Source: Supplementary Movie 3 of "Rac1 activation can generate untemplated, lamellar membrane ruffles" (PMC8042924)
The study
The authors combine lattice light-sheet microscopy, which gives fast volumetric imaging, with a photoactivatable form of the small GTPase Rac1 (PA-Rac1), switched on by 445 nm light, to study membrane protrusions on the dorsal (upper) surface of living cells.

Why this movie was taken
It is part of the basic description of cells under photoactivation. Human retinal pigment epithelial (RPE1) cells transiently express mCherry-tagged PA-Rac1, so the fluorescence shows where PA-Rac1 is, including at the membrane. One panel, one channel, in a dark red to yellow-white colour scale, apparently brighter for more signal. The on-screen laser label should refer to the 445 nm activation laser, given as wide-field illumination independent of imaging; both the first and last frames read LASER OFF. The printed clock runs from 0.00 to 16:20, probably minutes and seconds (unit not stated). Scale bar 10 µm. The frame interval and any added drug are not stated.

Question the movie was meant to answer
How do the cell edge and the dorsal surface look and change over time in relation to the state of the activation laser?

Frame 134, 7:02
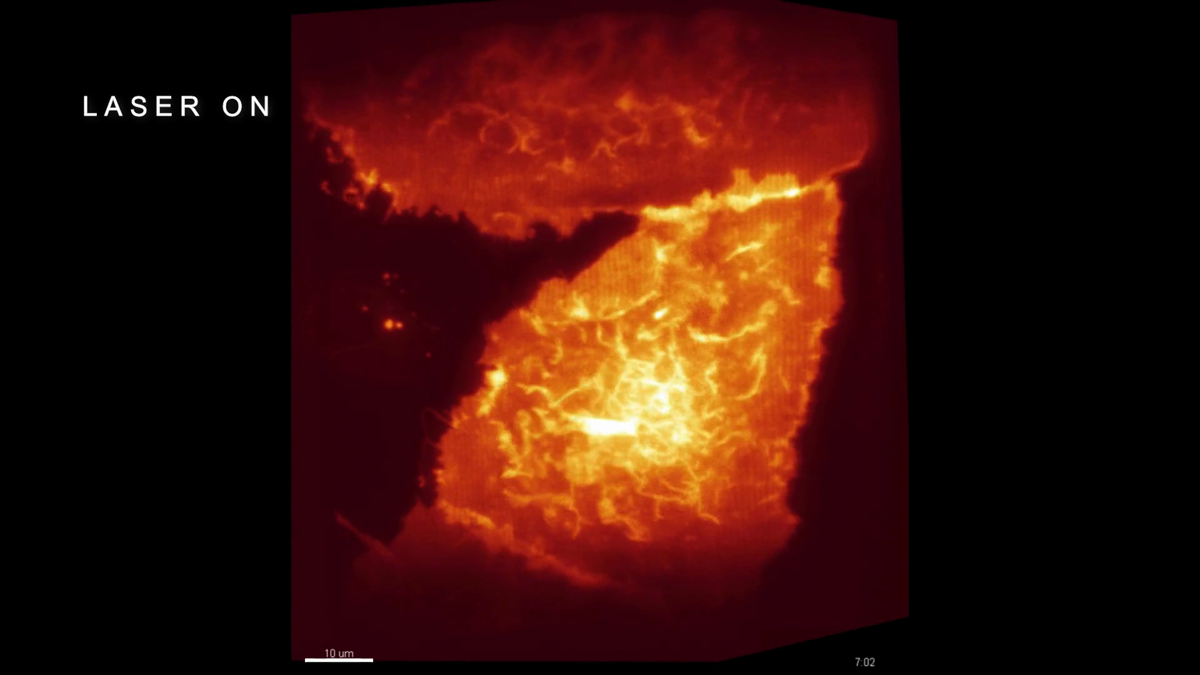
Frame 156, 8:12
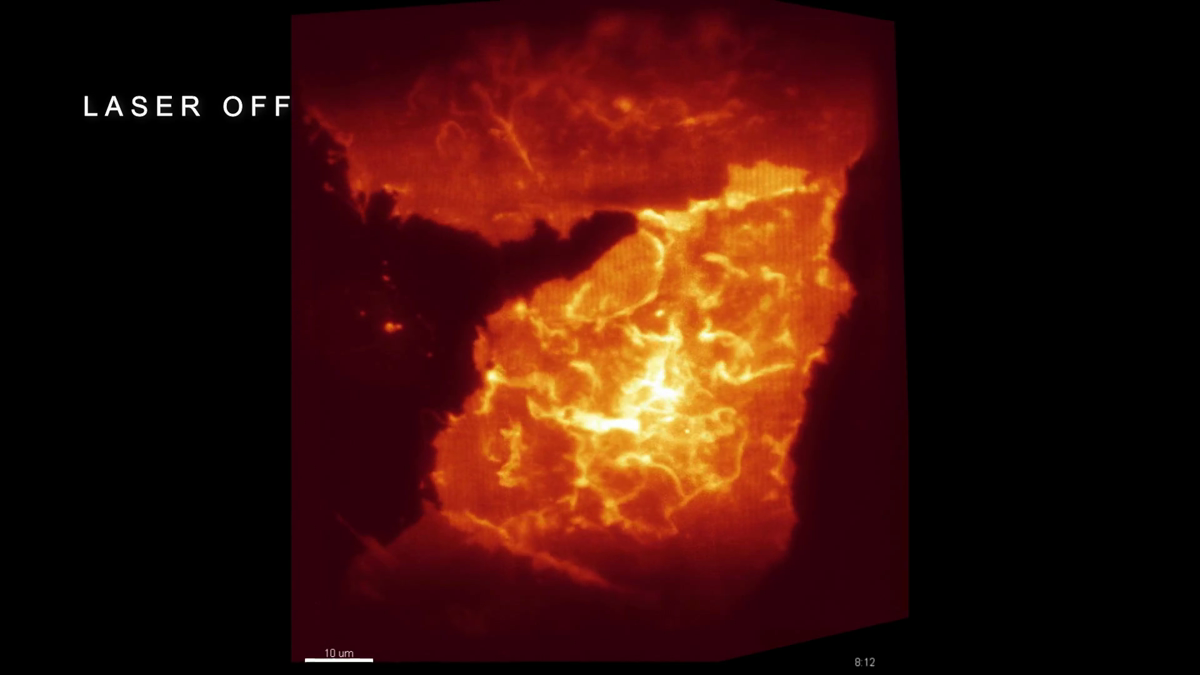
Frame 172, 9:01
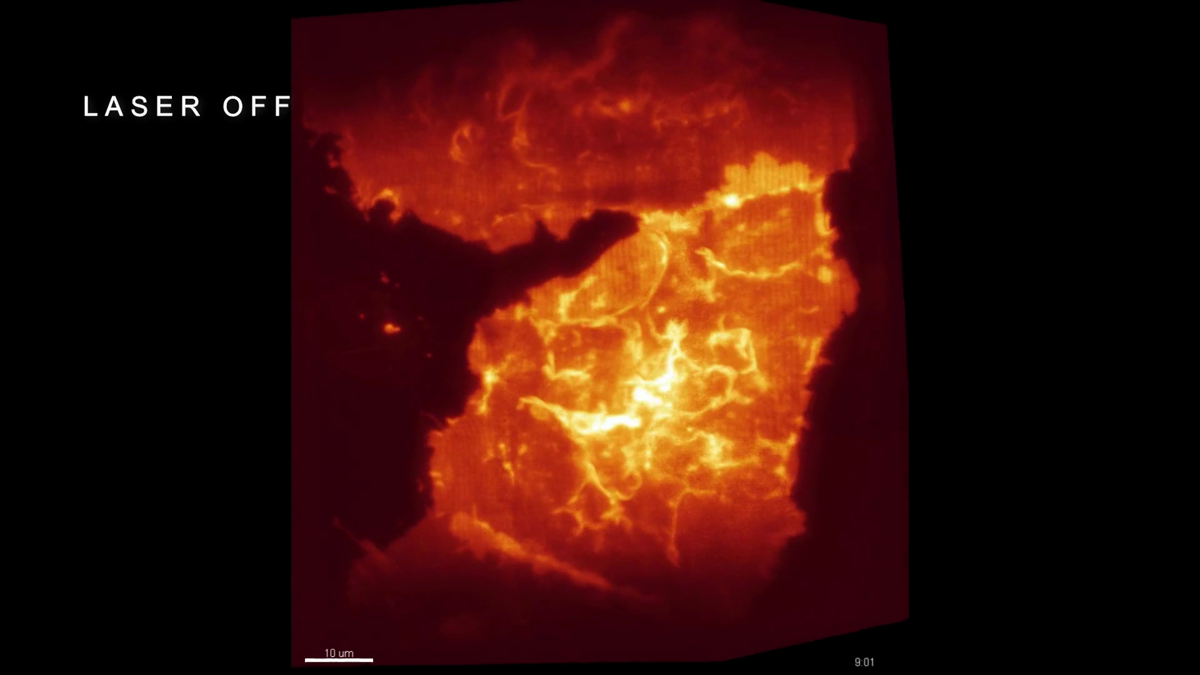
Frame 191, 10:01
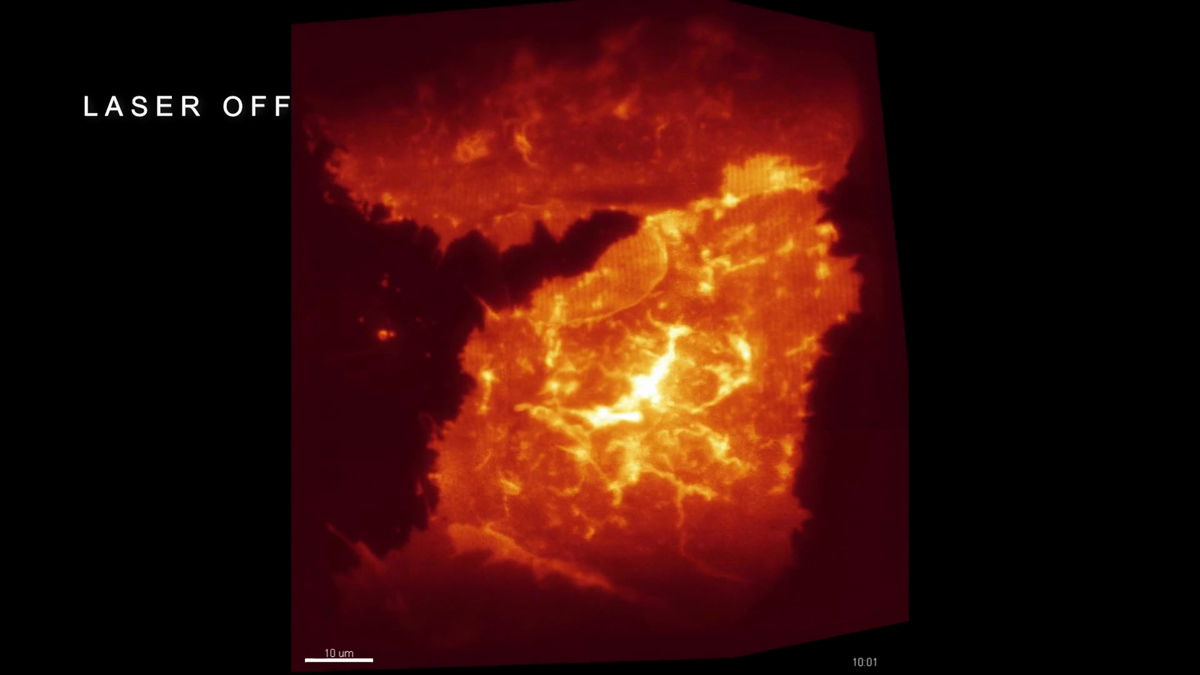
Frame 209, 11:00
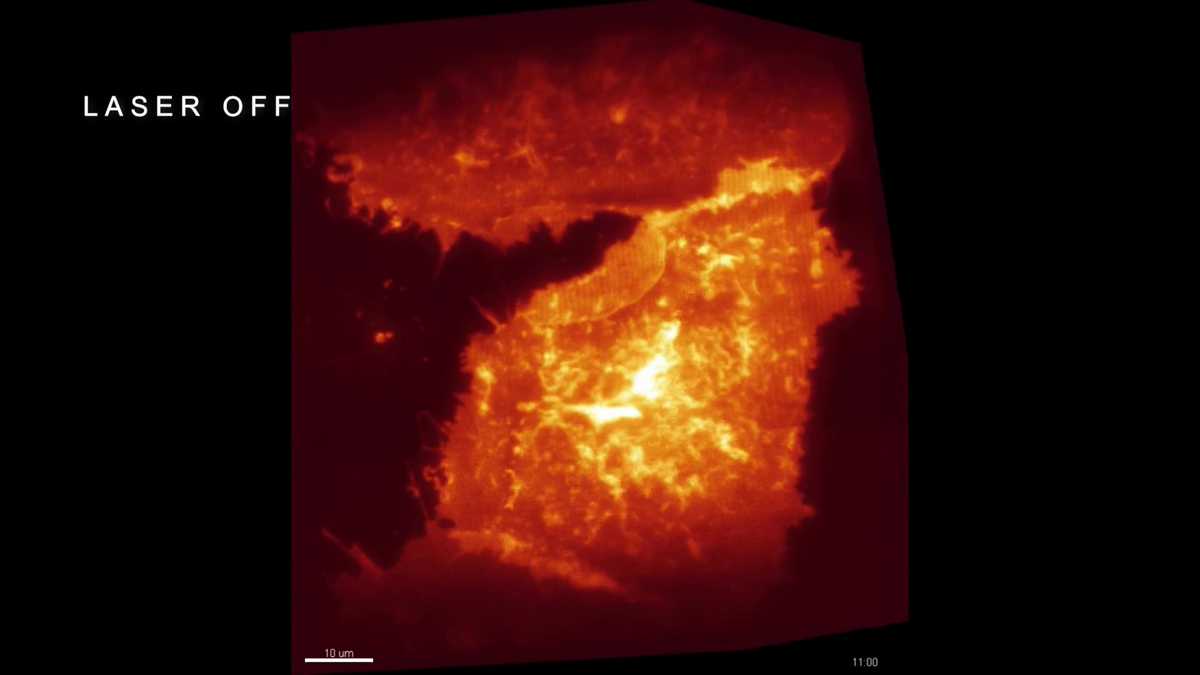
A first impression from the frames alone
The biological off-response follows a late brightness drop rather than the printed label. Seen: the label changes to off at 7:25, but long ridges and local spreading continue to about 9:01. The small brightness step that came with the label's on-switch reverses only at about 9:01-9:11, just as ridges begin to fail. Inference: activation light may have reached the cells until then, so recovery was prompt. If the label is correct, ridges outlived the light by over 90 s, pointing to slow re-caging, downstream memory or a self-sustaining ruffle state. The two readings give very different off-kinetics.

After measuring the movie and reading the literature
Laser-off label may be early in one movie
In this movie the words "LASER OFF" appear at 7:25, but both visible cells dim only at about 9:01-9:11, and the one cell whose edge was measured goes on spreading until soon after that later time, so the label may be too early.

What is missing comes first. No laser log exists here, the cell-free background is clipped, and brightness steps do not match the labels in any of the three other labelled movies. What follows is one activation event in Movie 3: two cells for brightness, one for spreading.

Blue light activating Rac1 makes the cells flatten short projections, spread, and build long ridges. The label says the light was on from 5:43 to 7:25. With the printed ON, the main cell brightens by 6.7% and the neighbour by 2.3%. At printed OFF neither changes (-0.4%, +0.35%). The reverse comes at 9:01-9:11: -1.4% then -4.0%, and -2.2% then -3.6%. Binned intensity changes are similar in size and opposite in sign. The image refreshes about every 10 s, so the codec cannot explain a gap of over 90 s.

In the main cell, area grows to about 9:50 and then shrinks. Right-edge reversal falls at frames 180-185 at 7 of 7 thresholds, about 15-45 s after the drop; area reversal at 182-188 at 6 of 7. Large-ridge contrast peaks near 10:08, so the ridges do not begin to fail at 9:01-9:11 as first written.

Several measurements go the other way. Outward motion slows after the printed OFF (left edge 7 of 7 thresholds, right edge 6 of 7, area 5 of 7) and the left-edge breakpoints, frames 152-165, precede the drop. Fine texture starts to return at 7:55. The off-step is uneven across the field and not a mirror of the on-step. Movie 2 dims about 2 min before its OFF label, and its ruffles break up after the label.

I still favour an early label, at 65%. The Methods say continuous wide-field 445 nm light was blocked by hand, timed by counting volumes (Fig. 1e), so a slip is easy. That 445 nm excites the extra signal is inferred, not tested. The main rival, at 25%, is that ruffles truly outlive the light; a LOV2 lifetime of 55-81 s and the paper's own statement of persistence for minutes make it reasonable.

Prompt recession after light-off is already known for this tool in PC-3 cells (PMC4029798). What remains is a caution: do not take off-kinetics from this movie's label. The paper's text and Figs 1-4 do not mention it; Figs 5 and 6 were not opened.

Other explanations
1. Label correct; ruffles and net spreading outlive the light by about 2 min through slow re-caging or downstream memory (about 25%). FOR: edges slow at 7 of 7 (left) and 6 of 7 (right) thresholds after 7:25; fine texture returns from 7:55; the LOV2 lifetime is about 55-81 s at 296 K; in Movie 2 ruffles last about 2 min after a dimming, if that dimming is light-off; the paper says organisation persists for minutes. AGAINST: no brightness change at 7:25; reversal of area and right edge comes only after 9:11; ridge contrast grows to 10:08.

2. Light off at another time and the 9:11 drop is a focus, rendering, display or imaging-laser change (about 10%). FOR: the drop is uneven left to right and the slab is slowly turning. AGAINST: it is the largest fall in 2 of 2 cells and is followed by reversal; slab-edge jumps occur at frames 100, 168 and 258.

3. Codec artefact: rejected; it explains about 10 s at most.

4. Bleaching: gradual, so cannot make a one-refresh step.

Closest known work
PMC4029798 (opened, passages) is nearest: mCherry-PA-Rac1 in PC-3 cells under 445 nm; extension and ruffling 'promptly receded' after irradiation ceased. Same prompt off-response; differs in cell type and local irradiation.
PMC8042924 (source, opened): deactivation gives buckling, collapse and closure; the timing in this movie is not examined.
PMC8203412 (opened, passages): PA-Rac1 in RAW264; after light off, cups close, collapse or become tubules.
PMC4428443 (opened, passages): review; LOV2 lifetime about 55-81 s (WT, 296 K).
LEFT AS NEW: only a caution about the off-label of one movie; no new biology is shown.

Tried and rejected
Cell-free background as a light gauge: clipped at the display floor and disturbed by slab-edge changes. Single fixed-threshold area: jumps with brightness, so several fixed and scaled thresholds were used. Sharp scan boundary as proof of a mid-volume block: the 172-175 drop is stronger on the right but has no clean edge. First script on other movies ran out of memory, redone in a check. Automatic label detection in Movie 2 gave false hits at 67-68 and 101; OFF at 73 confirmed by eye. Movie 10's largest step (82-83) is mainly recovery from a one-frame dip, although it falls at a label change; Movie 5's +4.5% at 13 and -3.7% at 15 bracket its label ON at 14 without persisting. Searches found no direct report of blue-light excited mCherry signal as a timing marker. Not done: edge tracking in the upper cell.

